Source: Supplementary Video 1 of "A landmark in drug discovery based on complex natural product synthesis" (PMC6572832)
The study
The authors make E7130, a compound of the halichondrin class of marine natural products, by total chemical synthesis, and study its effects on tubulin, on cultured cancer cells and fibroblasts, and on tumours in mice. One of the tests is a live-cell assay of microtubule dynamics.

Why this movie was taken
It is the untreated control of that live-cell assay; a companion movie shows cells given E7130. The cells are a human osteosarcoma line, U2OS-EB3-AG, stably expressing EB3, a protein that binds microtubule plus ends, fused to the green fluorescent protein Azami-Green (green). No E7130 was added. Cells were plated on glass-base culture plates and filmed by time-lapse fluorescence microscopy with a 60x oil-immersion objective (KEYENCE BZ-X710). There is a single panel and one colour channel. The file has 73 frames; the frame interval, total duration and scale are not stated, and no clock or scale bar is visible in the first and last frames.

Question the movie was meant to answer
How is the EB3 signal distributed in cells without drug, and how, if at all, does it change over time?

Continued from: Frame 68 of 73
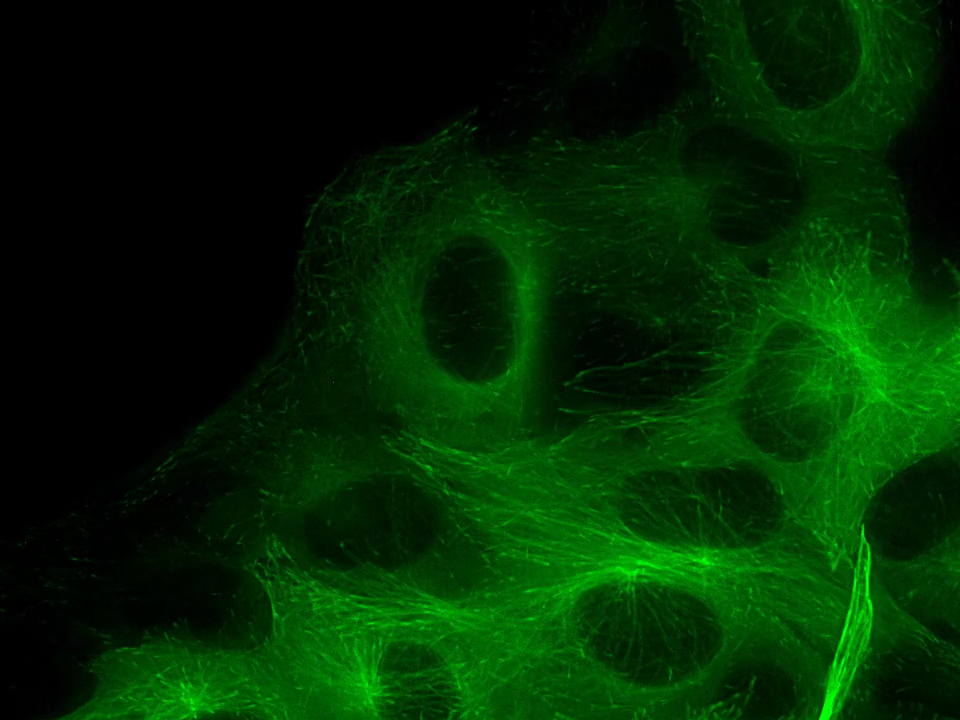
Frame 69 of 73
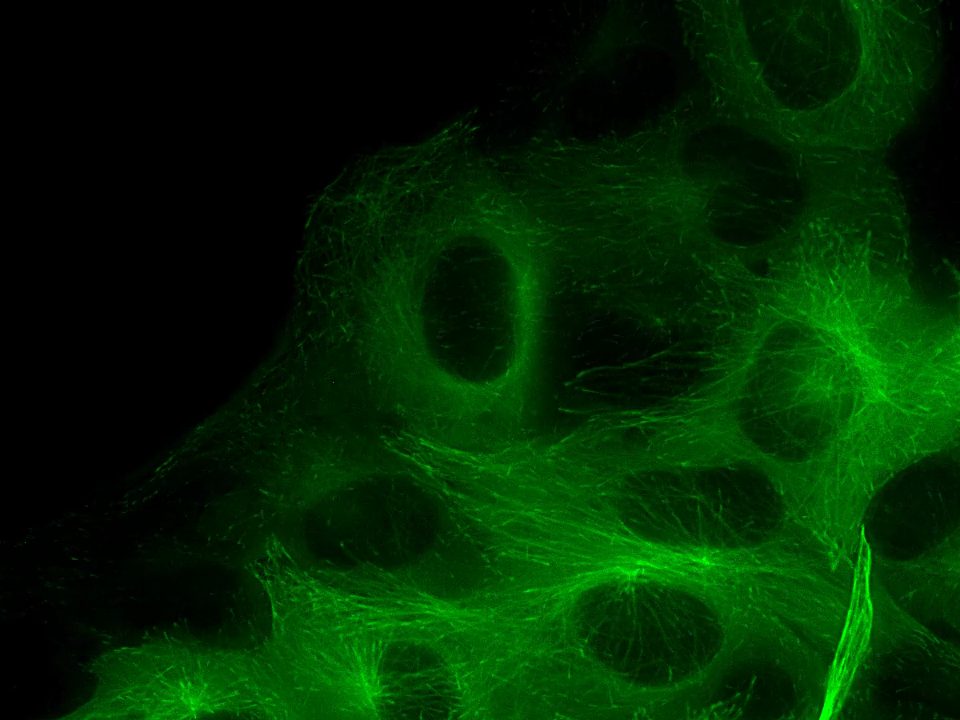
The cells show no visible change in array organisation over this single step, which fits steady growth at the tips: one interval carries a typical comet forward by only about a tenth of its own length, far too little to reshape the network. Most of the comets that can be followed through this step move slightly forward along their track and few move back, so plus ends are still growing. Small EB3 dashes over the oval nucleus and bright segments in the fan below the paired foci differ only slightly, while the foci and radial filaments hold.

Over the dim cell, the outer ends of both the upper and lower strands show no clear move in one step, which by itself cannot separate a paused end from one growing at the usual pace.

At the ragged front, several of the brightest segments remain recognisable in place. Some of that signal is probably stalled ends or older lattice, with growing tips moving among them.

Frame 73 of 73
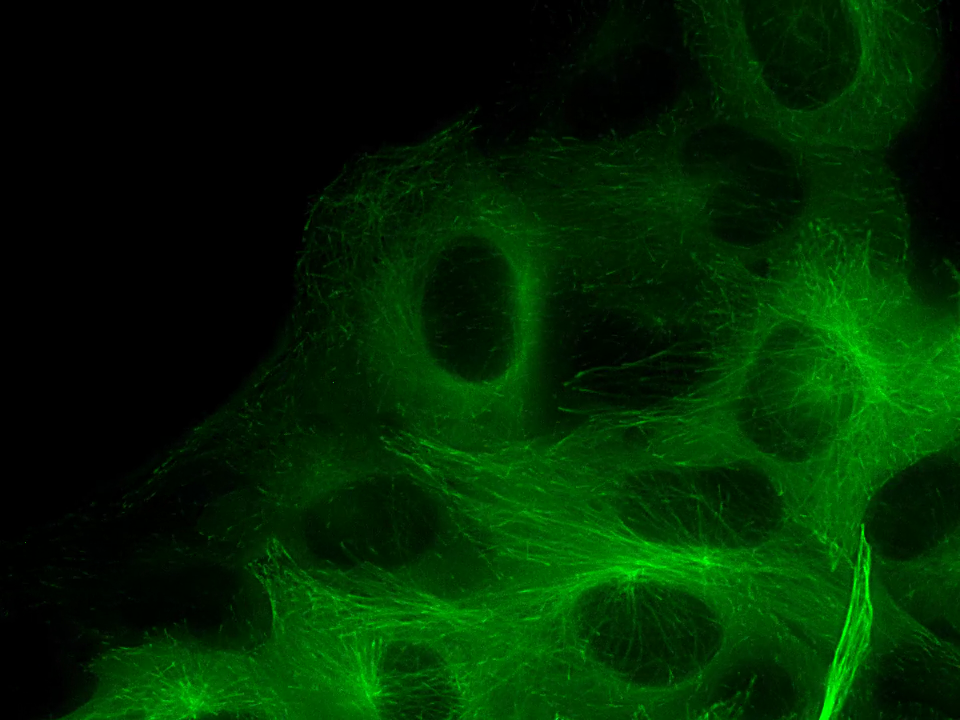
The cells end the recording as they began it, growing microtubules from lasting organizing centres. Over these last steps comets across the elongated nucleus and around the round nucleus still move, so plus ends are still growing. The paired foci, the radial fans and the cluster of hooked ends beside the narrow process keep their layout. The filaments in that process separate no further, while the lower strand end over the dim cell still moves outward and the upper one hardly does.

For the control, the answer is that EB3 marks many dispersed growing tips plus some persistent, probably older lattice, with no lasting loss of comets apart from focus change and slight dimming. The tips travel mostly outward, a typical one by its own length in about eight frames, and many stay visible for ten frames or more before they fade and others replace them. Growth and catastrophe therefore probably stay balanced without drug. A drug effect should be judged by loss or slowing of the short, moving dashes, because EB3 on persistent filaments could outlast growth. Comet speed in real units remains unknown here, as neither scale nor interval is given.

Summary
These undrugged osteosarcoma cells keep growing and renewing their microtubules while each array keeps its overall shape. From other work, EB3 binds the young lattice behind a growing plus end and leaves as that lattice matures, so short moving dashes mark current growth. The frame interval is unknown, so times are frame numbers.

At frame 1, dashes filled the thin cytoplasm and filaments radiated from bright juxtanuclear foci, probably centrosomes. Throughout, comets glided along their own axis, mostly outward where arrays are open enough to tell, a typical one covering its own length in about eight frames. Between about frames 31 and 33 the focal plane shifted, probably toward the cover glass, revealing margin comets and microtubules passing beneath nuclei. From frames 34 to 73 growth continued, and bright ends gathered in ragged fronts near probable cell borders.

Over the dim cell, a lower strand end advanced steadily outward by more than five comet lengths from frame 34 to 73, while the upper strand end crept by less than two. The nuclei did not shift, so this was not drift. Growth and catastrophe probably stayed balanced.

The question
The movie answers most of this. EB3 forms many short dashes throughout the cytoplasm, concentrates at juxtanuclear foci, weakly decorates long filaments and is largely excluded from nuclei. Over time the dashes advance gradually while foci and arrays persist. Comets that can be followed often last ten frames or more, and their number near the free edge is unchanged from frame 34 to 73. Mean signal falls by about a tenth overall, probably by bleaching, and the change near frame 31 is mostly focus. Growth speed in real units, true comet lifetime and catastrophe rate remain unanswered: interval and scale are missing, crowded tracks break, and shrinking ends carry no EB3.

The companion movie, apparently of the same cell group after E7130, keeps the foci and some filaments, but the same tracking finds only about 40 clearly moving comets in 28 frames, against about 360 to 720 here. Its dimmer signal may account for part of that difference. In other cells, the related drug eribulin slowed growth at a low dose that left EB1 comets visible, and reduced comet density at higher doses (PMC4747180).

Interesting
First, EB3 stays on filaments in the narrow process throughout, yet one filament end there runs toward the tip faster than most comets, and an outer filament bends over to join the tip by about frame 58. This could be EB3 overexpression decorating old lattice or stable bundles, with some ends still growing or sliding. I am fairly sure of the persistence and the movement, not their cause. Compare low-expressing cells, image tubulin alongside, and stain for acetylated tubulin.

Second, bright, sometimes hooked ends collect near probable cell borders (frames 34–73), and comets move toward these fronts without the fronts advancing. Ends could be captured or stalled at the cortex, or undergo catastrophe there. The strands over the dim cell, by contrast, do extend, and may belong to the brighter neighbour around the round nucleus. I am fairly sure of the clustering and the extension, less of which cell owns the strands. Label membrane and CLASP, deplete CLASP, and photobleach marks on the lattice to separate growth from sliding.

Third, two foci lie close together between neighbouring nuclei. They may be the centrosomes of two cells, or of one binucleate or recently divided cell; I cannot choose between these. Staining pericentrin, centrin and plasma membrane would tell, and lineage imaging would test recent division.

